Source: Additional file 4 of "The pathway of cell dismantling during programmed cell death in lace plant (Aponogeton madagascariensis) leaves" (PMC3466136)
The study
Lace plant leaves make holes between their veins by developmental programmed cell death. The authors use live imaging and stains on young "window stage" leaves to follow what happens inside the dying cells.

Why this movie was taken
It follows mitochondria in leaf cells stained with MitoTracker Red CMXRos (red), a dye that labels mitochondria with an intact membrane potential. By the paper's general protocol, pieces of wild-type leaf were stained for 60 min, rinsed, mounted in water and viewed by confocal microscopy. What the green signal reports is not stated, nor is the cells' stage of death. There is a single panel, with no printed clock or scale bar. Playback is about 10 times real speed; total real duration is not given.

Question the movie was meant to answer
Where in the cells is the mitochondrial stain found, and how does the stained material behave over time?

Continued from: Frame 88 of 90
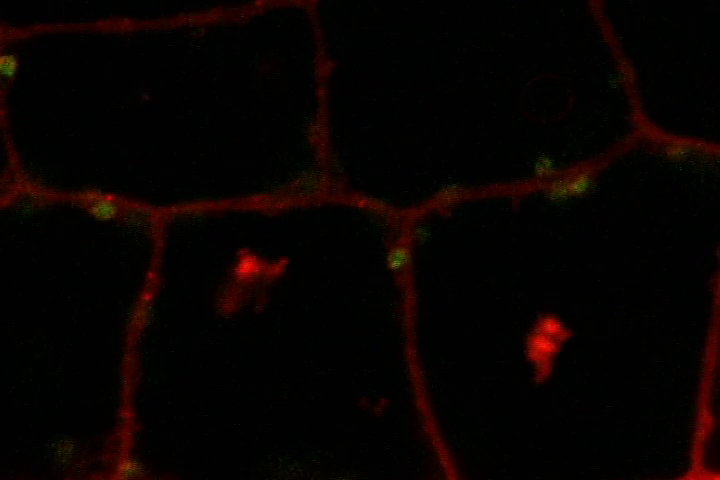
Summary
Young lace plant leaf cells confine their cytoplasm to a thin layer around a large vacuole, and during hole formation the vacuole takes up and degrades cell contents. Here (frame numbers only; real duration unknown) MitoTracker marked cell borders weakly and lobed clumps in the apparent vacuole space strongly. The clumps are probably aggregated mitochondria. They carry almost none of the second, probably chlorophyll, signal, so few intact chloroplasts seem to be caught in them.

New scans enter only about every 15 frames (16, 31, 46, 61, 76) and then fade in, so the movie holds about six separate views. From view to view the clumps changed shape irregularly. The right-hand clump stepped away from the side wall three times (frames 16, 31, 46), slightly back (61), then away again (76), ending about 1.4 clump lengths from its start. Its lower middle neighbour mostly rearranged its lobes.

The upper right clump was all but gone by frame 46, the lower left by 72, and the upper left faded almost in place by 88. Presumed chloroplasts kept their places, but many faded while others appeared, so the plane of view probably drifted in depth; bleaching may have dimmed the stain as well. The cells stayed intact, with no visible collapse.

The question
The movie answers partly. MitoTracker lies faintly along cell borders, where some is probably bound to the wall (as reported in PMC3118178), in small wall puncta, and most strongly in clumps away from the walls (frame 1). The clumps change shape, turn and shift independently, with no sustained directed streaming. This fits loosely joined material in vacuolar fluid or on a loose tether, though intermittent actin-driven movement remains possible.

The caption that best matches this movie says the aggregates contain mitochondria and move in the vacuole by Brownian motion. The irregular steps allow this, and earlier lace plant work reports sporadic, random movement of aggregates in early dying cells and little movement later (PMC3118178). One optical plane without a tonoplast marker can't show whether clumps are inside the vacuole or in cytoplasm crossing it. Retained CMXRos can't show current membrane potential or establish the stage of death.

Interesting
1. The right-hand clump repeatedly shows a dark centre (frames 15, 30, 60, 75), which keeps to the same end but is missing at 45. It could be a vesicle with mitochondria around it, or a loop of joined mitochondria. I am fairly sure the gap is real, but not of its nature. Fast z-stacks with a membrane dye, or electron microscopy, could separate these.

2. The right-hand clump is about three chloroplast widths long, yet one step (frame 31) covers nearly two chloroplast widths. If scans are only seconds apart, that seems large for thermal motion alone, so flow in the vacuole or a pull from a strand may contribute. Confidence is low without a scale or clock. Faster scans with step sizes measured against time, and actin disruption, would test this.

3. Several neighbouring cells each show about one large clump (frame 1). Mitochondria might be gathered before vacuolar degradation, but clumped dye or debris could look similar. An independent mitochondrial marker with a tonoplast label would test identity and location; a reversible potential dye with an uncoupler would test energisation.

4. A large, very faint ring in the upper right cell becomes clearer from about frame 57 onward, without moving or changing size, nearly three chloroplast widths across. A constant size argues against a blurred particle and for a sharp sphere coming into focus. Arabidopsis vacuoles can contain spherical tonoplast bulbs (PMC4411111), and this may be a similar structure or a vesicle. Confidence is low; tonoplast labelling with z-stacks would tell.

